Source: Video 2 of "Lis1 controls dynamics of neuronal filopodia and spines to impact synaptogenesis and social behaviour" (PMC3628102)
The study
The authors ask what loss of one copy of Lis1 does to dendritic protrusions, synapses and social behaviour in mice. Earlier work linked reduced Lis1 to altered activity of Rho-family GTPases, so they also test inhibitors of Rho kinase (ROCK), which acts downstream of RhoA.

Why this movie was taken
To film filopodia on living dissociated hippocampal neurons after 2 days in culture. If it is Video 2, the neuron is Lis1+/-, recorded before and/or after 1 h in two ROCK inhibitors (10 µM Y-27632 and 10 µM HA1077); which part this file holds is unsure. The label is probably myr-Venus, a membrane-targeted yellow fluorescent protein, shown white on black. Spinning-disc confocal, 63X objective; the methods give one image every 2 min for 20 min. No clock or scale bar is visible in the frames supplied.

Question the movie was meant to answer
Do the filopodia along the dendrite change in length or position over time, and does their behaviour depend on ROCK activity?

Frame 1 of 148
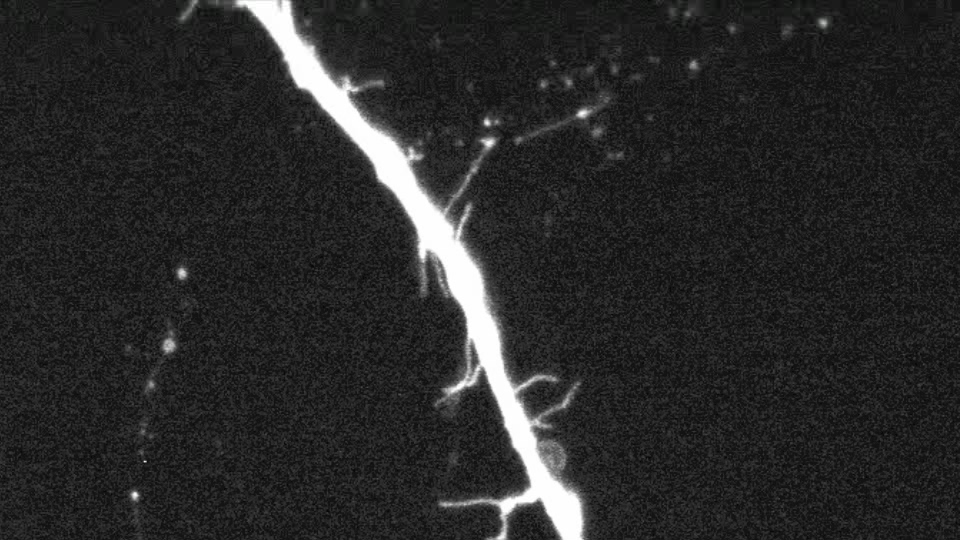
A young hippocampal neuron extends a thick process, probably a future dendrite, whose shaft bears filopodia: thin, actin-filled fingers of membrane. In other work, filopodia lengthen when actin assembles at their tips faster than the network flows rearward, and shorten when that balance reverses; they explore the surroundings, and some later become branches or contribute to synapses and spines. RhoA acts through ROCK to raise myosin II contractility and, via LIM kinase and cofilin, to stabilise actin filaments. Lis1, a dynein regulator, has been linked to Rho-family GTPase activity, so losing one copy could alter filopodial turnover, and ROCK inhibition tests whether that pathway is responsible. Neither genotype nor drug state can be read from this image.

The neuron already carries roughly ten protrusions on both flanks of the shaft, unevenly spaced and often clustered. Some are short and straight, others long, bent or forked, suggesting that several actin bundles can share one base. The membrane label, probably myr-Venus, reveals these thin processes, while the saturated shaft hides any that lie over it. Faint beaded strands farther away may be thin neurites or membrane remnants. One frame cannot show which filopodia are growing, retracting or stable; this is the baseline for judging that.

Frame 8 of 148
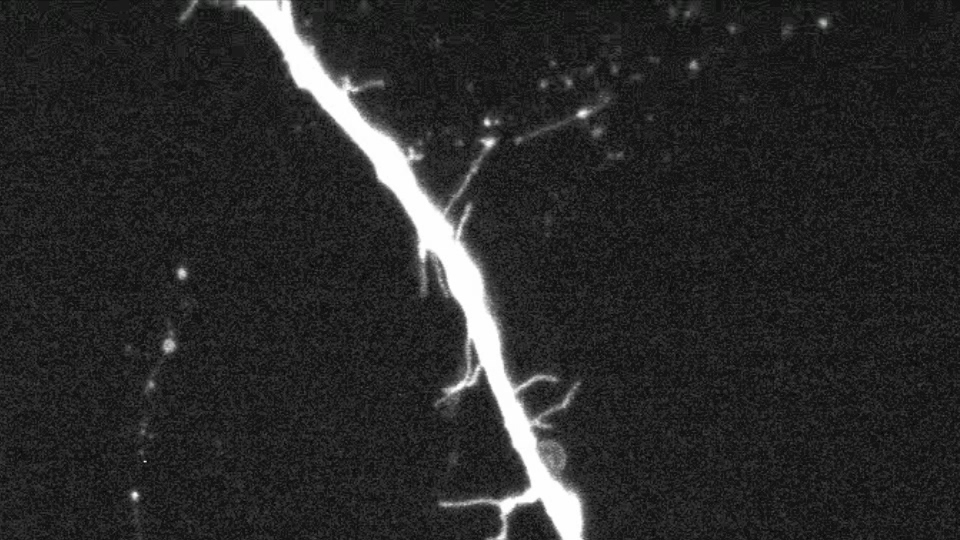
The neuron shows no measurable change: every filopodium keeps its length, bend and attachment point on the shaft, including the forked pair near the thick end and the long straight one reaching toward the beaded strand. The beads on the distant strands have not moved either.

This should not be read as evidence that the filopodia are stable or that ROCK inhibition has frozen them. Even the background grain looks essentially unchanged, and a 20 min recording at one image every 2 min yields only about 11 images, far fewer than 148. The file therefore probably holds each image for several frames, and the whole interval may show a single moment in the neuron's life. In other work, filopodia on young neurons change length visibly within a minute or two, so the next new image should be the first real test of their turnover.

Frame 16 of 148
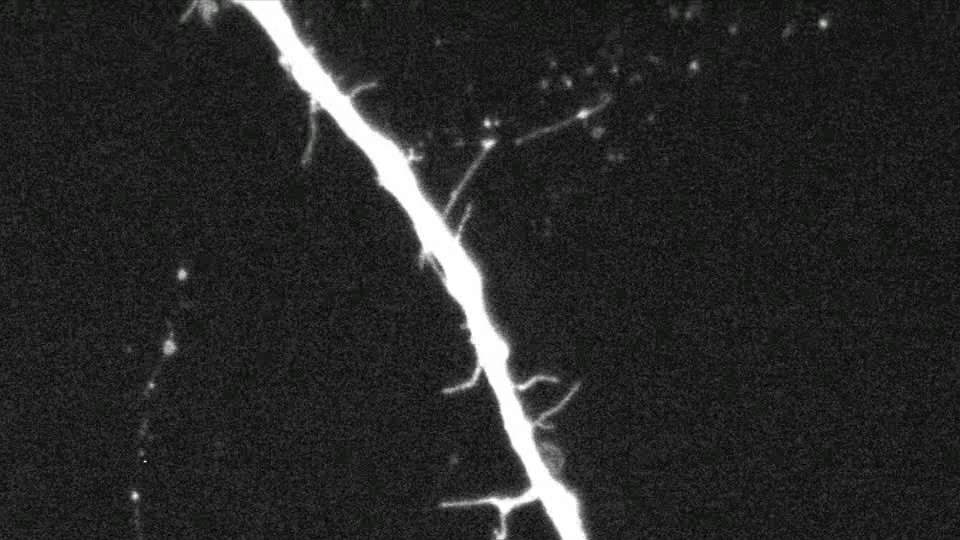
The neuron is remodelling its filopodia quickly and locally, extending some while withdrawing others. A long, thin filopodium now projects from the upper flank where none was visible before, and a small fan of membrane has appeared near the shaft's upper end. Midway along the same flank, the longer member of a pair has shrunk to a stub, and farther down, one of two strands that met has gone, leaving a single bent filopodium. Because neighbours behave oppositely, the balance of tip actin assembly and rearward flow is probably set within each filopodium rather than across the whole dendrite.

The long filopodium reaching toward the beaded strand keeps its tip in place, perhaps by adhesion, and the thick forked branch near the lower end also persists. The shaft bulges slightly at one edge, perhaps an early protrusion.

All this appears as one jump between held images, nominally 2 min apart, so intermediate steps are lost. Turnover is clearly active, but its dependence on ROCK remains untested.

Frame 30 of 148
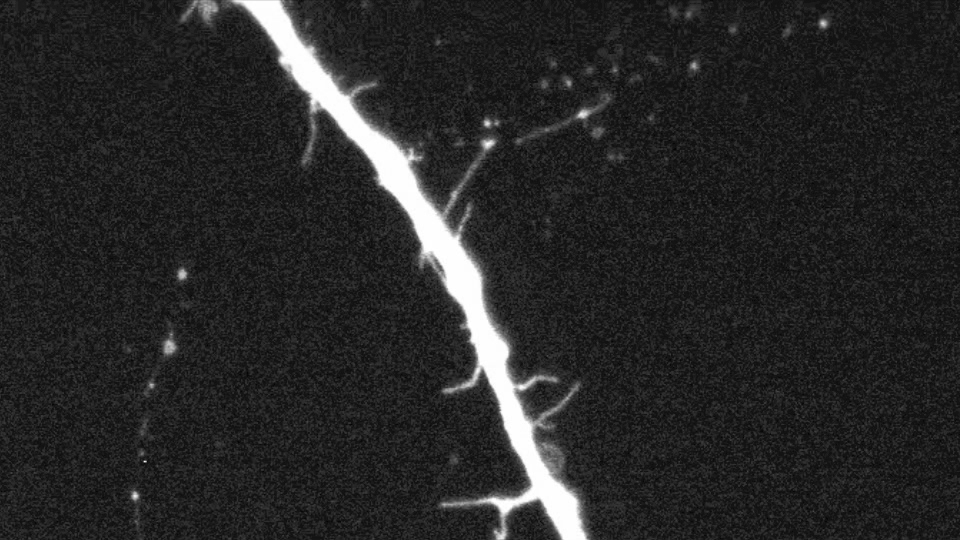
The neuron shows no new filopodial growth or withdrawal. The long filopodium on the upper flank, the one ending beside the beaded strand, the bent pair lower down and the forked branch all keep their lengths, bends and attachment points. Because the background grain also barely changes, this is most likely one image held on screen, so it says nothing about pauses in actin assembly or the effect of ROCK inhibition.

If every image is held equally long, this hold and the earlier jump fit about 15 frames per image, or roughly ten images in the file, close to what a 20 min recording at 2 min intervals would give. The faint rounded loop beside the shaft, just above the forked branch, may be a thin membrane veil or a curled filopodium; its slight change in texture is too small to count as movement. The next image should show whether the newly extended filopodium persists or retracts.

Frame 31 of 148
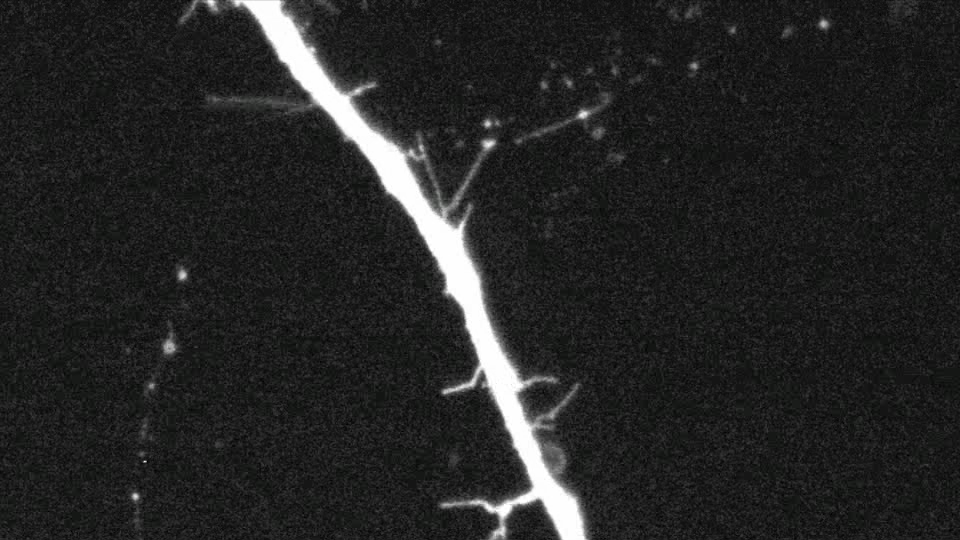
The neuron is again extending and withdrawing filopodia side by side, so the turnover is continuing. On the upper flank facing away from the beaded strand, the recently extended filopodium has either swung outward and lengthened or been replaced: a longer, fainter process now leaves nearly the same site at a steep angle to its old course. Its broad, streaked look suggests a pair of filopodia, a thin membrane veil or sweeping during the exposure.

On the other flank, a new filopodium rises from the base of the one anchored near the beads, forming a V. Shared roots like this could arise if a patch of actin-nucleating and bundling proteins starts several filopodia. Meanwhile, the small cluster midway along the shaft has withdrawn, and the bulge I called a possible early protrusion has flattened without producing one.

The anchored, bent and forked processes persist, consistent with adhesion or greater maturity. The jump supports 15 frames per image; ROCK dependence still needs a comparison recording.

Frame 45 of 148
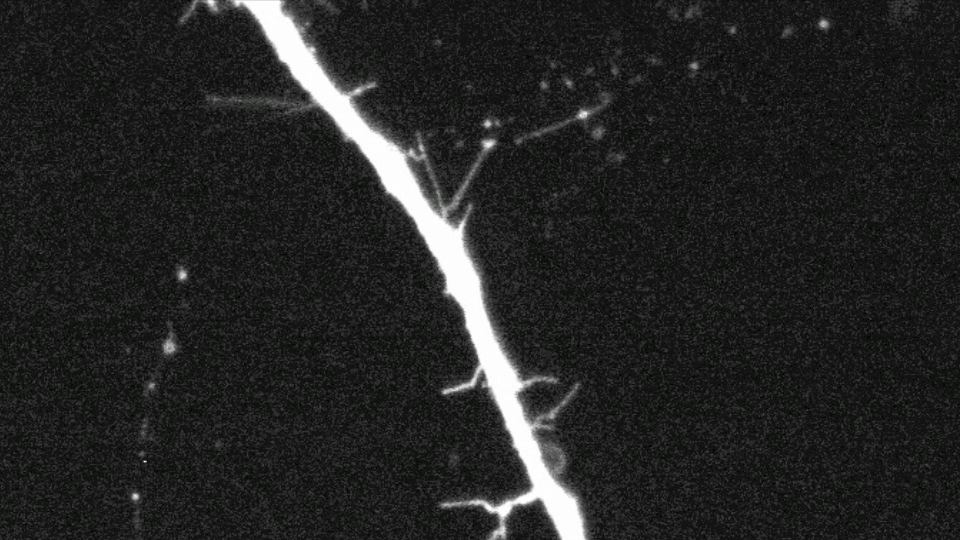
The neuron shows no new growth, withdrawal or sweeping of its filopodia. Both arms of the V beside the beads, the bent and forked processes and the long, faint filopodium on the opposite flank keep their lengths, angles and attachment points, and the rounded membrane beside the shaft also stays put. The only differences are slight changes in grain and sharpness, so this is almost certainly the same image held on screen, not a pause in actin turnover.

The neuron has therefore been sampled at only three distinct moments so far, with filopodia gained and lost across both intervals between them. The streaked filopodium is equally broad throughout, as expected of a held image, so a paired process, a veil and movement during the exposure all remain possible. The next new image should show whether it and the new arm of the V persist. Nothing here bears on ROCK dependence.

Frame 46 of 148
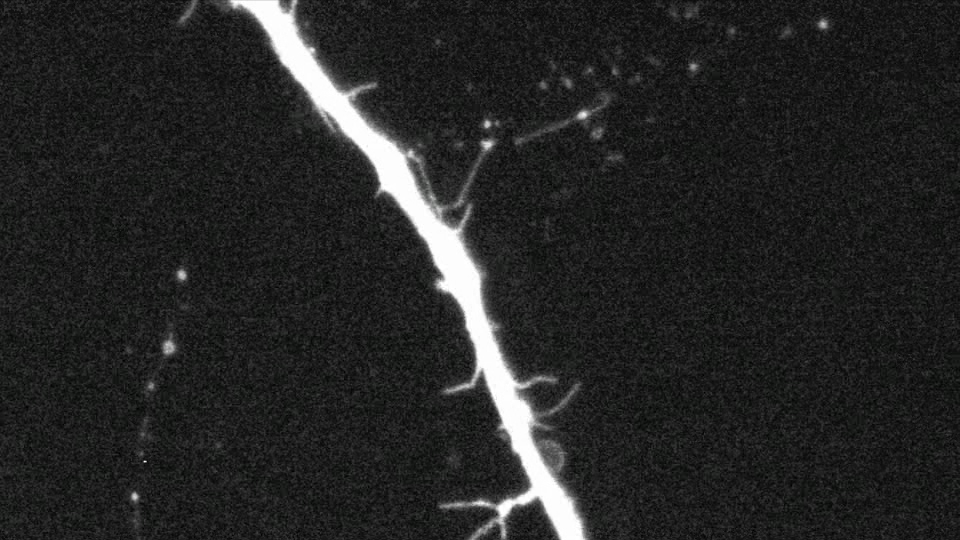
The neuron keeps recycling its filopodia, losing its longest free one while starting several small ones. On the flank away from the beaded strand, the long, streaked filopodium has gone. A short, thin strand now lies against the shaft near its old base, so it probably withdrew or folded back. Its loss within one interval fits a mobile, poorly anchored process.

Farther down that flank, a new spike has appeared and a slight bump has grown into a bud, probably where fresh actin assembly is pushing the membrane out. The thick forked branch has also extended an additional finger near its fork, as a maturing branch might.

The filopodium ending at the beads keeps its tip in place, but its lower part has acquired a sharp bend toward the other arm of the V, which now leans against the shaft. Adhesion between the arms could pull it sideways, though slack is possible. ROCK dependence remains untested.

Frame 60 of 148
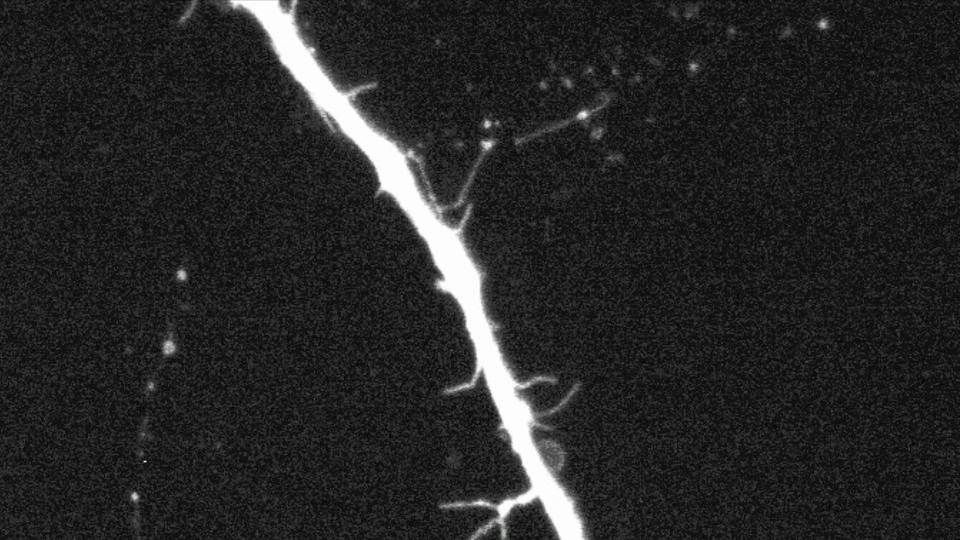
The neuron neither grows nor withdraws any filopodia here. The sharply bent filopodium that ends at the beads, the arm leaning against the shaft, the new spike and bud on the opposite flank, and the forked branch with its extra finger all keep their shape. Since each earlier remodelling came exactly 15 frames after the last, this is almost certainly the fourth image held on screen, not a pause in actin turnover. The sharp bend is therefore known from only one moment, so whether tension, adhesion or slack holds it there remains open.

The rounded structure beside the shaft shows a faint, evenly filled interior with a slightly brighter rim. That fits a thin-walled membrane bleb or veil better than the curled filopodium I suggested earlier, although debris resting on the dendrite is also possible. ROCK dependence remains untested.

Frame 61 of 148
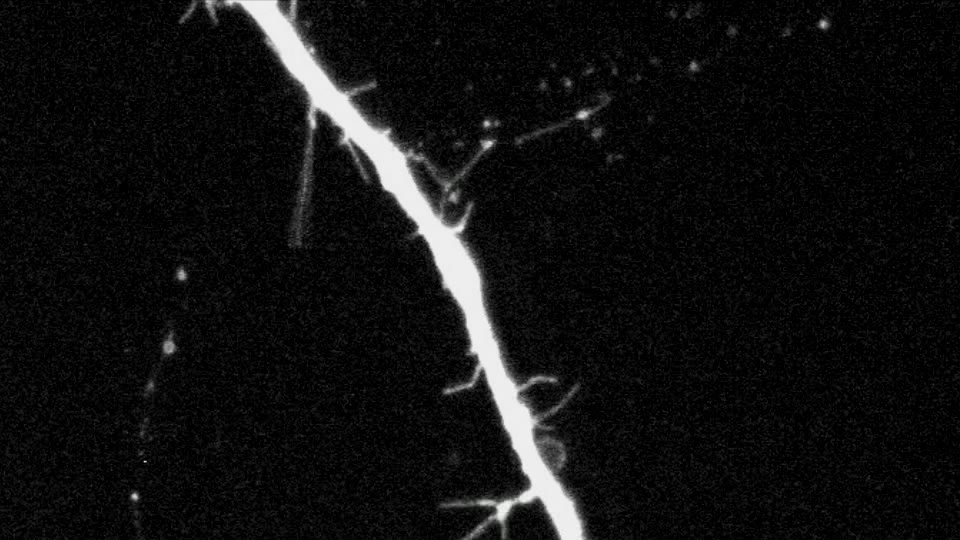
The neuron again turns over its free filopodia while keeping the anchored and branched ones. On the flank away from the beads, a long process projects once more from near the site where the streaked filopodium disappeared. Either this is a spot that repeatedly starts filopodia, or the old one had folded against the shaft and swung out again, so its loss need not have been a withdrawal. Its image is narrow at the base and broadens toward the free end, which favours sweeping about the base during exposure, though a splayed pair is possible. A shorter strand lies just below.

Farther along, the recent spike and bud have shrunk away, so both were transient, while a new small spike appears between their sites.

The two arms of the V now meet away from the shaft, above a short stem, with the outer tip still at the beads. Their contact has shifted outward and the upper arms have straightened, which fits adhesion under tension better than slack. ROCK dependence remains untested.

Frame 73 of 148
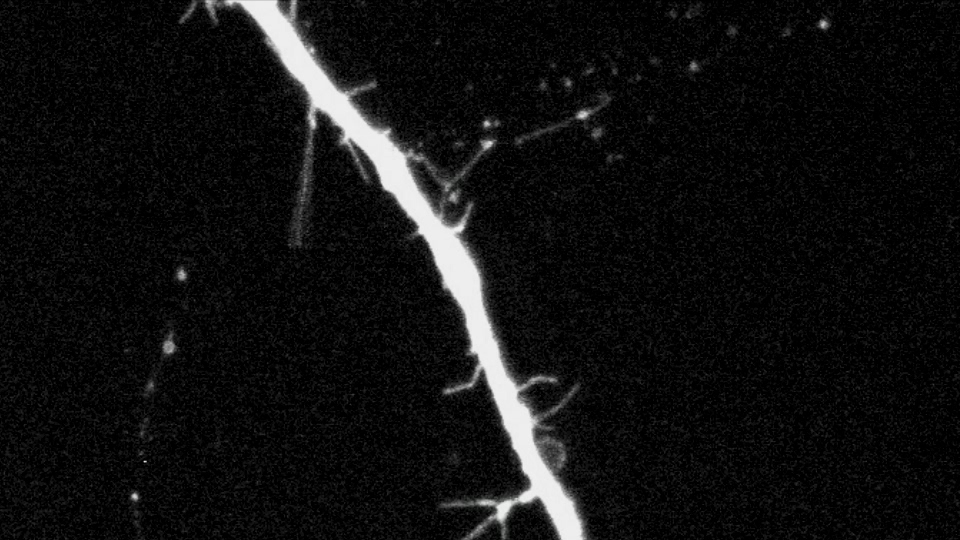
The neuron shows no new growth, withdrawal or sweeping of its filopodia. The long filopodium facing away from the beads, the shorter strand beside it, the joined arms of the V, the bent pair lower down and the forked branch all keep their lengths and attachments. This is almost certainly the fifth image held on screen, so it is not evidence of a pause in actin turnover.

The inner arm of the V runs back to small puncta right beside the shaft, so it may be a separate filopodium rooted higher up that touches its neighbour, rather than a sister from a shared stem as I implied. A bright swelling lies close to the junction, but a single moment cannot show whether it is an adhesion site. The long filopodium ends in an abrupt, straight edge, probably an imaging or compression effect, so its true tip may lie farther out. ROCK dependence remains untested.

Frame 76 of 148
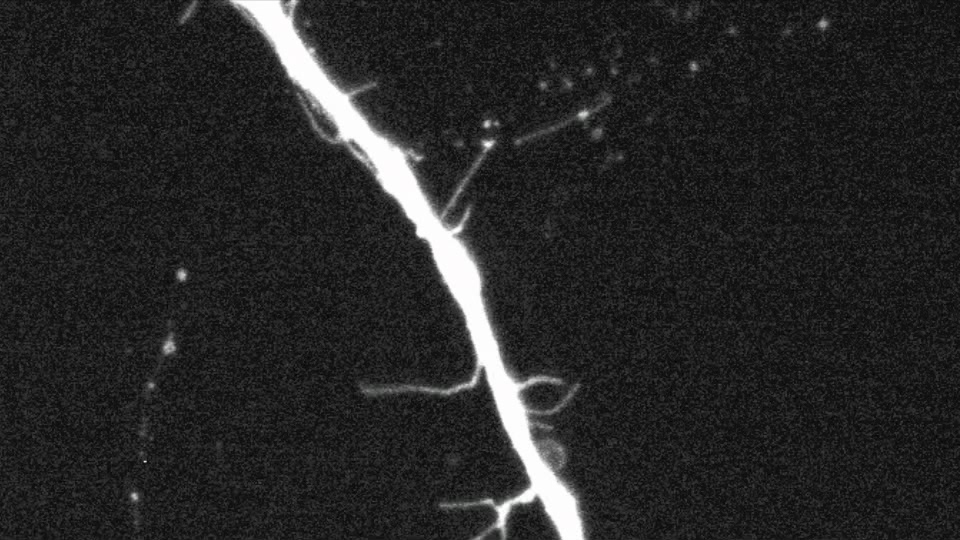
The neuron sharply extends one persistent filopodium while withdrawing or folding back others. On the flank away from the beads, the bent filopodium in the lower half keeps its base and bend but is now roughly three times as long, so actin assembly at its tip probably outpaced rearward flow. An established filopodium can therefore restart growth.

Higher on that flank, the long process no longer projects, and thin strands loop along the shaft beside its old base. This favours folding back over complete withdrawal, though new strands are possible. The whole image is brighter, so dimming does not explain the loss.

The inner arm of the V has shrunk to a stub beside the puncta, supporting a separate root there, and the swelling at the junction has gone. The outer arm, its tip still at the beads, now runs straight to the shaft, as expected if its neighbour had been pulling it sideways and let go. ROCK dependence remains untested.

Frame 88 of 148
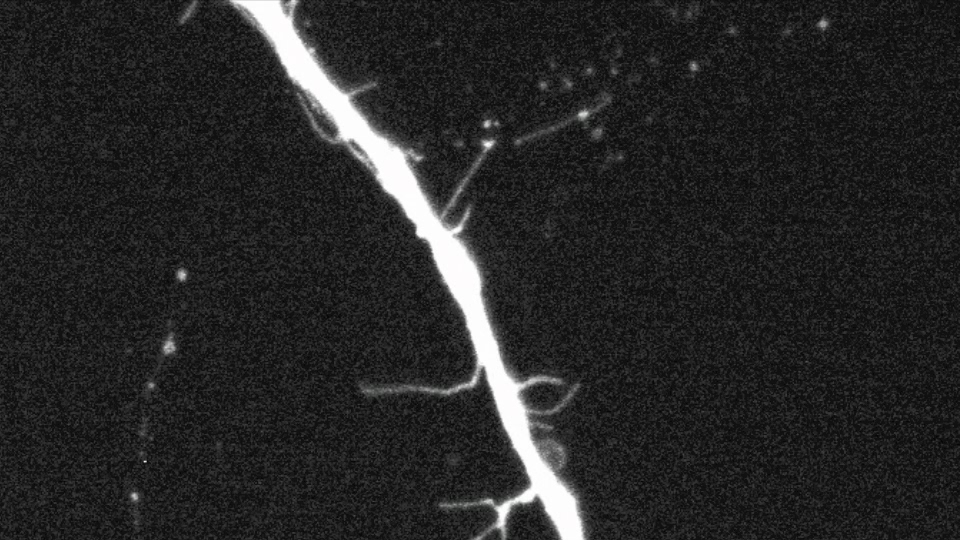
The neuron shows no further growth, withdrawal or folding of its filopodia. The newly lengthened filopodium on the flank away from the beads keeps its bend and reach, and the looped strands higher up, the anchored filopodium, the curved pair and the forked branch are also unchanged. This is almost certainly the sixth image held on screen, so it does not show that the lengthened filopodium has stabilised.

That filopodium is bright near its base and becomes fainter and broader toward its free end. The membrane signal added up across its width falls by only about a third and then stays nearly level along most of the outer part, which fits a single process sweeping during the exposure better than one that thins steadily. My inference of tip growth still needs a caveat: part of the apparent gain could come from a segment swinging into focus.

The short hooked filopodium close to the foot of the anchored one has kept its tip in the same place since the recording began, so it is an established neighbour rather than a sign of fresh initiation there. ROCK dependence remains untested.

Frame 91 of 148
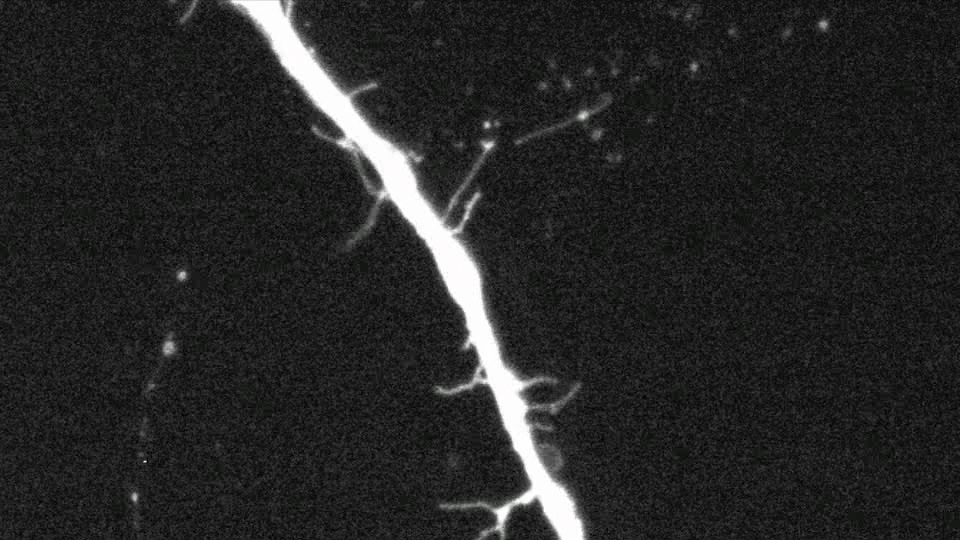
The neuron has reversed its most dramatic extension. The filopodium that tripled in length has lost more than half its reach within one interval, so that growth was a transient probe. Rearward flow probably now outpaces tip actin assembly, although tilting of the faint outer part out of focus remains possible. The remaining part is evenly bright with a slightly hooked tip, and its base now has two roots around a tiny gap, perhaps because a new neighbour has touched it. A small spike has appeared just above.

Higher on that flank, the strands looped along the shaft have opened into separate processes: one short and jutting out, one still along the shaft and a longer, fainter one projecting away. This fits folded filopodia swinging free, though new growth could add to it.

On the opposite flank, the hooked filopodium beside the anchored one has lengthened, and the lower curved one has a small side bud. The anchored tip and thick forked branch persist. ROCK dependence remains untested.

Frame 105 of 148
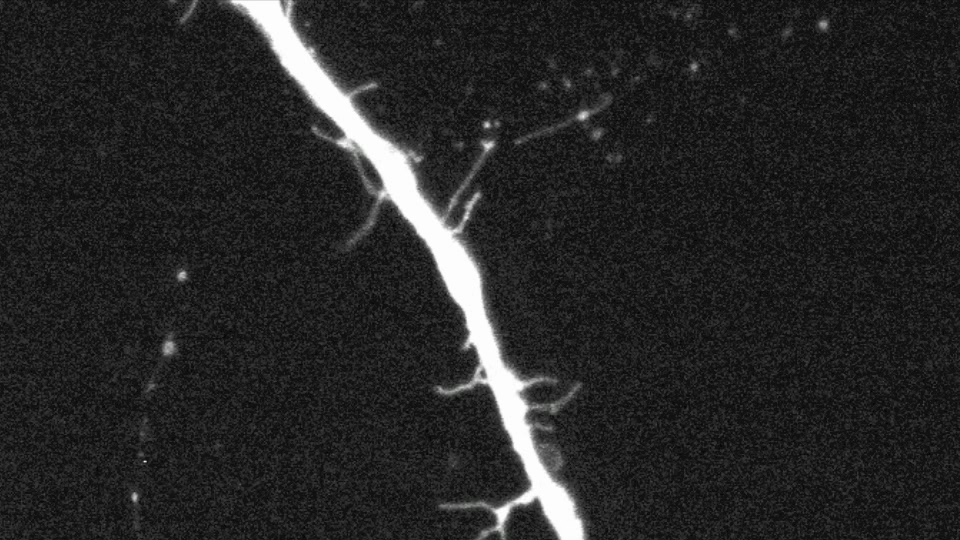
The neuron shows no new growth, withdrawal or swinging of its filopodia. The shortened filopodium with two roots, the small spike above it, the strands opened out higher on that flank, the anchored filopodium with its hooked neighbour and the forked branch all keep their lengths and attachments. This is almost certainly the seventh image held on screen, so it does not show that the retracting filopodium has stopped. Nor could it show rearward flow still outpacing assembly, as my "now" implied; that inference covers only the preceding interval.

The hooked filopodium is brighter and more uneven along its length than the anchored one beside it. Since the label probably marks membrane, the neighbour may hold more membrane or lie closer to the focal plane; brightness alone does not measure its actin. The next new image should show whether the two-rooted base and the side bud persist. ROCK dependence remains untested.

